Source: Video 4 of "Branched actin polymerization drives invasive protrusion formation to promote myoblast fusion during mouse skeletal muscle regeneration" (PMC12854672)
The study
The authors ask what branched actin polymerization, made by the Arp2/3 complex, does in satellite cell-derived myoblasts (SCMs), the mononucleated cells that rebuild muscle after injury. They use conditional knockout mice, cultured SCMs, live imaging and electron microscopy.

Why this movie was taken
To look at the contact site between two living SCMs in culture. The cells are mouse SCMs in differentiation medium (24 hours according to the caption; the main text says day 2), with no knockout or drug mentioned. Both cells co-express LifeAct-mScar, which reports F-actin, and Arp2-mNG, which reports the Arp2/3 complex. Three panels are stacked: LifeAct-mScar on top (shown in green), Arp2-mNG in the middle (shown in red), merge at the bottom. These display colours are as labelled in the frames. Single confocal focal plane, one image every 2 min; the printed clock runs from 0 to 32 min. Some frames may be repeated or carry arrows added by the authors. No scale bar is seen in the first and last frames.

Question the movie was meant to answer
How are F-actin and Arp2 distributed where the two cells meet, and how do this distribution and the cells change over time?

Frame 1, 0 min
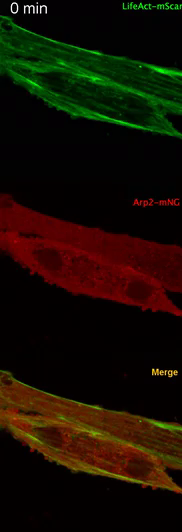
Two muscle precursor cells lie side by side, the arrangement from which myoblasts fuse into multinucleated fibres. Differentiating myoblasts elongate, align and adhere before their membranes merge. In fly muscle, Arp2/3-branched actin drives invasive protrusions that press one cell's membrane against its partner and promote a fusion pore; whether mammalian partners share that fixed asymmetry is unresolved (PMC13703696). Arp2/3 makes dense, pushing networks, whereas stress fibres are mostly unbranched, contractile bundles. LifeAct reports both, so Arp2-mNG is needed to suggest where branched actin forms.

For now the cells are apposed but distinct. LifeAct marks long parallel bundles, strongest along the free edges and the shared border. Arp2 is mostly diffuse, with fine puncta and no compact focus at the contact matching LifeAct. The lower cell holds more Arp2-mNG: its rim is about 1.3–1.8 times as bright as the neighbouring cytoplasm, with a sharp step at the border. That unequal loading is a built-in tracer, since a pore would let the soluble pool even out. Small Arp2-containing knobs stud the lower cell's free edge. Both Arp2-poor ovals, probably nuclei, lie inside this brighter cell, so it may already have fused once.

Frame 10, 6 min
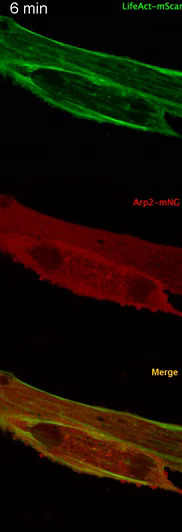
The two cells stay separate, as the sharp step in Arp2 level at their border shows, but the lower cell is reorganising its actin along the contact. The broken patches that LifeAct marked on the border at 0 min give way by 4 min to a smooth, continuous bundle that arches beside the left nucleus and persists at 6 min. Arp2 forms only a broad rim there, slightly brighter than along the free edge and not peaked on the bundle, so the arch is more likely cortical or perinuclear bundled actin, perhaps under tension, than a branched network pushing into the neighbour. A slight focus shift could also have brought a different actin layer into view, since the nucleus is outlined more sharply too.

The narrow slit between the cells near their left end, clear at 0 min, is mostly gone by 2–6 min, suggesting closer apposition there. At 2 min, a small spot carrying both LifeAct and Arp2 appears beside the left nucleus and is gone by 4 min. It is probably a short-lived branched-actin patch, perhaps on a vesicle, but it lies away from the contact.

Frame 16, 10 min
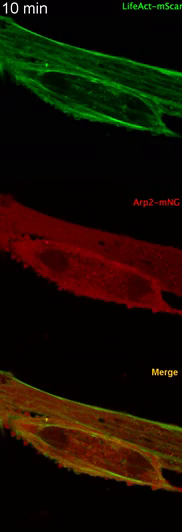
The two cells now show the first spot at their contact where F-actin and the Arp2/3 complex are concentrated together. At 10 min a compact LifeAct focus with matching Arp2 sits on the border above the left nucleus; neither marker showed it at 8 min. Arp2/3 is therefore probably nucleating a small branched network there, within about 2 min. It could be the start of a protrusion pushing into the neighbour, but an endocytic actin patch or an adhesion remnant would look similar, and one time point cannot show which cell made it or whether it invades.

The focus lies at the end of a slit that reappears between the cells at 8 min and widens by 10 min, so the closer apposition suggested at 6 min was not lasting, or reflected a focus change. Local retraction may be opening the gap while the membranes stay attached beside it. The arched bundle persists without comparable Arp2 enrichment, still fitting mainly unbranched actin.

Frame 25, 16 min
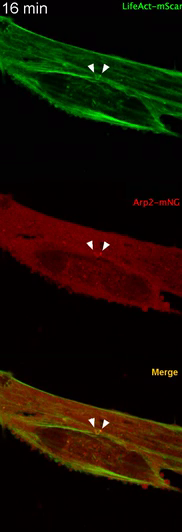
The two cells have almost certainly fused, because their cytoplasms are now mixing. Through 14 min the lower cell kept more Arp2-mNG than its neighbour. At 16 min Arp2 falls in the lower cell and rises in the upper one by nearly 20% beside the middle of the contact, tapering to a few per cent toward either end. The step at the border vanishes along most of its length. Total Arp2 in view changes by only about 1%, and LifeAct shows no matching rise, so a focus or brightness change explains this poorly. Soluble Arp2-mNG has most likely flowed through a pore that opened between 14 and 16 min.

The rise is centred near two tiny prongs, marked by the authors' arrowheads, that carry both markers and project from the arched bundle toward the upper cell. The pore therefore probably lies close to them. The 10 min focus is no longer distinct in its place by 12 min, when a fainter focus with both markers lies farther along the border; at 14 min a compact one sits at the future prong site. These may be successive sites of Arp2/3 nucleation, the last leading to fusion, but the membranes are unlabelled.

Spots with both markers also flare beside the left nucleus at 14 min and fade, so such patches are not exclusive to the contact.

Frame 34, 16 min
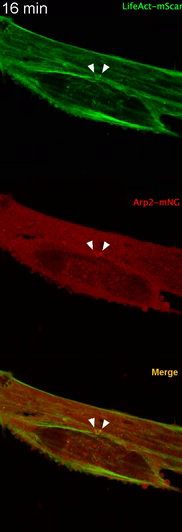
This is the same 16 min image held on screen, so the unchanged prongs say nothing about how long they last or whether they are growing.

The held image catches the mixing before it is complete. Arp2-mNG in the former upper cell is highest alongside the prongs and declines toward both ends of the visible cell, as expected if it spread from a pore near them. A remnant of the step survives beside the right nucleus, away from that site.

The two prongs diverge in a small V from the arched bundle, rising roughly a quarter of a nucleus's width. LifeAct outlines both, and Arp2 is stronger toward the tip of the right-hand one, where new branches may be adding fastest, though the difference is only a few pixels. In fly muscle an actin focus with invasive protrusions precedes overt fusion by about 12 min on average (PMC4256407). Here prongs and mixing first appear in the same image, so they could be the projections that opened the pore or actin left at its edge. Both cells carry both markers, so the prongs' cell of origin and any invasion remain unproven.

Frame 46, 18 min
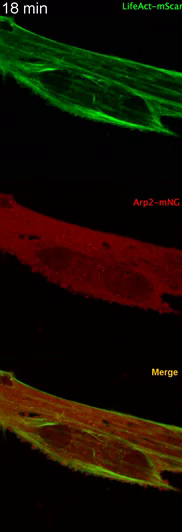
The newly joined cells keep mixing and begin to lose the actin that lined their border. By 18 min Arp2-mNG is no longer rising beside the former prong site but has risen in the more distant right part of the upper cell, as a pool spreading from mid-contact would. The step between the cells is gone on the left and middle and survives faintly beside the right nucleus. Total Arp2 in view drops about 8%, perhaps because it spreads into parts outside the field or the focus changed.

The paired prongs did not persist: the V is gone, and only short, oblique LifeAct strands lie near its base without distinct Arp2. With a pore already open, such a pushing network may no longer be needed and could disassemble within 2 min, although it could also have left the focal plane. The arched bundle is interrupted too, leaving a bright left segment and a shorter piece near the prong site. Severing, loss of the cortex at the opening, or a focus change could do this.

A small LifeAct spur with some Arp2 rises above the left nucleus. The slit at the left end is reduced to small holes, probably trapped extracellular space. The Arp2-poor gap in the former upper cell was already there at 6 min, so it is more likely a vacuole.

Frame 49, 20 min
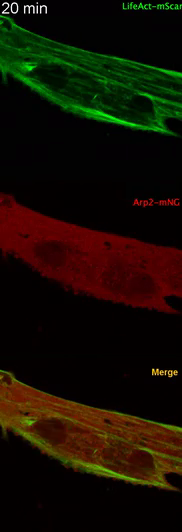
The fused cells now share one fairly even Arp2 pool, and the structures that kept them apart are being dismantled. By 20 min no step in Arp2 marks the former border, even beside the right nucleus. LifeAct along the border has weakened from the level at 16 min, most beside the left nucleus and between the nuclei, although straight bundles still run nearby.

The left nucleus has begun to shift into the space freed: its border-facing edge moves about a third of its diameter toward the former border between 18 and 20 min, while the upper cell's free edge stays put. Loss of the arched bundle beside it may have removed a barrier, though a different focal level could account for part of the change.

The spur above the left nucleus is gone, and the strands near the former prong site have faded to patches without clear Arp2, so neither matured into a lasting protrusion. The remaining left segment of the arch is a compact, bright LifeAct wedge at the nucleus's end, without matching Arp2; it may have recoiled under myosin tension. The slit at the left end has shrunk to one small hole, fitting membranes drawing together or merging from the fused zone outward.

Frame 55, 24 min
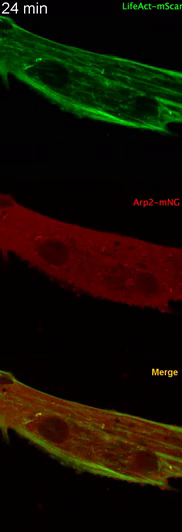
The fused cell keeps forming compact sites where F-actin and Arp2/3 coincide, now scattered through the shared cytoplasm and around the nuclei. At 22 min a small focus with both markers sits on the bundle over the right nucleus, another lies near the upper free edge, and finer Arp2 puncta collect between the nuclei. By 24 min those two foci are no longer distinct. New ones appear at the left nucleus's upper-left margin, as a short rod near the former border, and beyond the right nucleus.

Because the cytoplasms have already mixed, these sites are unlikely to be the protrusions that opened this pore. Their brief turnover fits endocytic or vesicle-associated actin better, and some may help remove leftover membrane or cortex.

The remaining separations are closing as well. The small left hole is gone by 22 min, and the dark cleft where the cells fork beyond the right nucleus shrinks to about a third of its 18 min area by 24 min. The merged region may be zippering outward, although changes in shape or focus could contribute. The LifeAct wedge shrinks by 22 min and gives way to a thin strand, and the former border's bundles become patchier.

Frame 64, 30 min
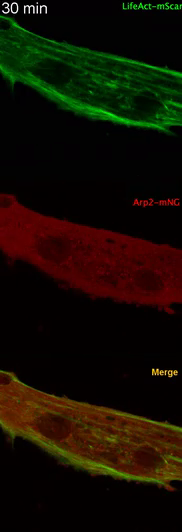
The fused cell continues to remodel as one unit, with short-lived Arp2-containing actin structures and further loss of its internal boundary. Of the 24 min foci, the one beside the left nucleus lingers as a dimmer cluster at 26 min, while the mid-cell rod and the one beyond the right nucleus are gone. At 28 min LifeAct shows a beaded arc at the far side of the right nucleus with matching Arp2, and by 30 min only a straight strand remains there, without clear Arp2 enrichment. The arc lies near the last visible cleft between the cells, so it could be a ruffle or actin remodelling residual membrane, but a row of endocytic patches would look similar.

Between the nuclei, a LifeAct patch persists from 24 to 30 min, brightest at 28 min, with only modest Arp2. It outlasts the foci, so it may be a more stable actin meshwork, and it does not visibly extend as a protrusion.

The cleft beyond the right nucleus is nearly closed by 30 min. The left nucleus, which belonged to the lower cell, now reaches about to the line of the former border, a place it could hardly occupy while two cortices ran there.

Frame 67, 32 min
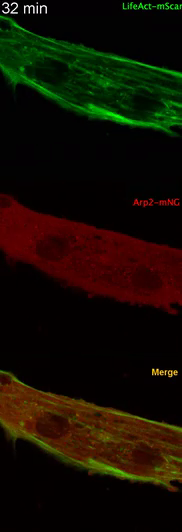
The fused cell ends the movie still remodelling its contractile actin, with no new Arp2/3-rich projection where the two cells met. Along the lower free edge, the LifeAct band divides by 32 min into a thin strand beneath the left nucleus and a thick, bright bundle with a blunt inner end. Arp2 shows no matching rise, so this is probably mainly unbranched actin being bundled or pulled together by myosin, although the left nucleus also sharpens, so a focus shift may contribute. The opposite free edge, smooth through most of the movie, stays slightly ruffled, as at 30 min.

The LifeAct patch between the nuclei persists, and small actin spots reappear around the left nucleus, consistent with continuing local assembly.

No border separates the former partners in either marker: the Arp2 step lost at 16–20 min has not returned, the clefts at both ends are almost closed, and the left nucleus has shifted by about half its diameter toward the former neighbour. A transient focus change would not give this lasting set of changes, so fusion is the best reading. Whether the brief prongs invaded and opened the pore is still an inference from where and when they appeared.

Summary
Differentiating myoblasts align, adhere and fuse to build muscle fibres. Arp2/3 adds branches to actin networks, which can push on membranes, whereas bundled actin mainly bears tension. At 0 min the two SCMs were apposed but distinct, and the lower cell, with both visible nuclei, held more Arp2-mNG, so a sharp step marked the border. An arched bundle without a matching Arp2 peak formed along the contact by 4–6 min. Compact foci with both markers appeared on the border at 10, 12 and 14 min, the last at the site of the two prongs arrowed at 16 min. Between 14 and 16 min the Arp2 pools began to equalise: the upper cell rose by nearly 20% near the prongs, less with distance, while the lower cell fell and the total in view changed by about 1%. This is cytoplasmic mixing, so the cells had almost certainly fused by 16 min. The prongs were gone by 18 min and the step by 20 min. Clefts at both ends then closed, the left nucleus moved to the former border, and brief Arp2-positive foci appeared throughout.

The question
F-actin and Arp2 are not sharply enriched together along the whole contact; they coincide in small structures lasting minutes or less, chiefly the 10 and 14 min foci and the 16 min prongs. The prongs stand where the transfer of Arp2-mNG is centred, and appear in the same 2 min interval as the mixing. That fits Arp2/3-built projections acting at the fusion site, followed by their rapid loss. Both cells carry both markers, there is no membrane label and only one plane, so invasion, its direction and the pore itself are not seen, and whether prongs preceded the pore is unresolved. Without an Arp2/3 perturbation, the movie cannot show that branched actin is required.

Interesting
1. The slit at the left end was widest at 14 min, shrank after mixing began and was gone by 22 min; the cleft beyond the right nucleus shrank from 20 min and was nearly closed by 32 min. The merged zone may zipper outward from one pore, trapping extracellular pockets on the way. Confidence is moderate for closure, low for the mechanism. A membrane dye, an extracellular fluid tracer and faster z-stacks would test it.

2. LifeAct in the central lower free-edge bundle began to rise at 14–16 min, before the border arch broke at 18 min, and stayed high while border LifeAct fell. Tension may move from the contact to the outer cortex as the cells join. Confidence is moderate for the change, low for the cause, since focus varied. Labelled myosin, laser cutting and blebbistatin would test it.

3. The left nucleus kept its place until 16–18 min, then moved about half its diameter toward the former partner by 32 min. Loss of the cortical barrier could free it, or motors could draw it to the middle of the new, wider cell. Confidence is moderate for the shift. A nuclear label in z-stacks, with dynein or myosin inhibition after fusion, would separate these.

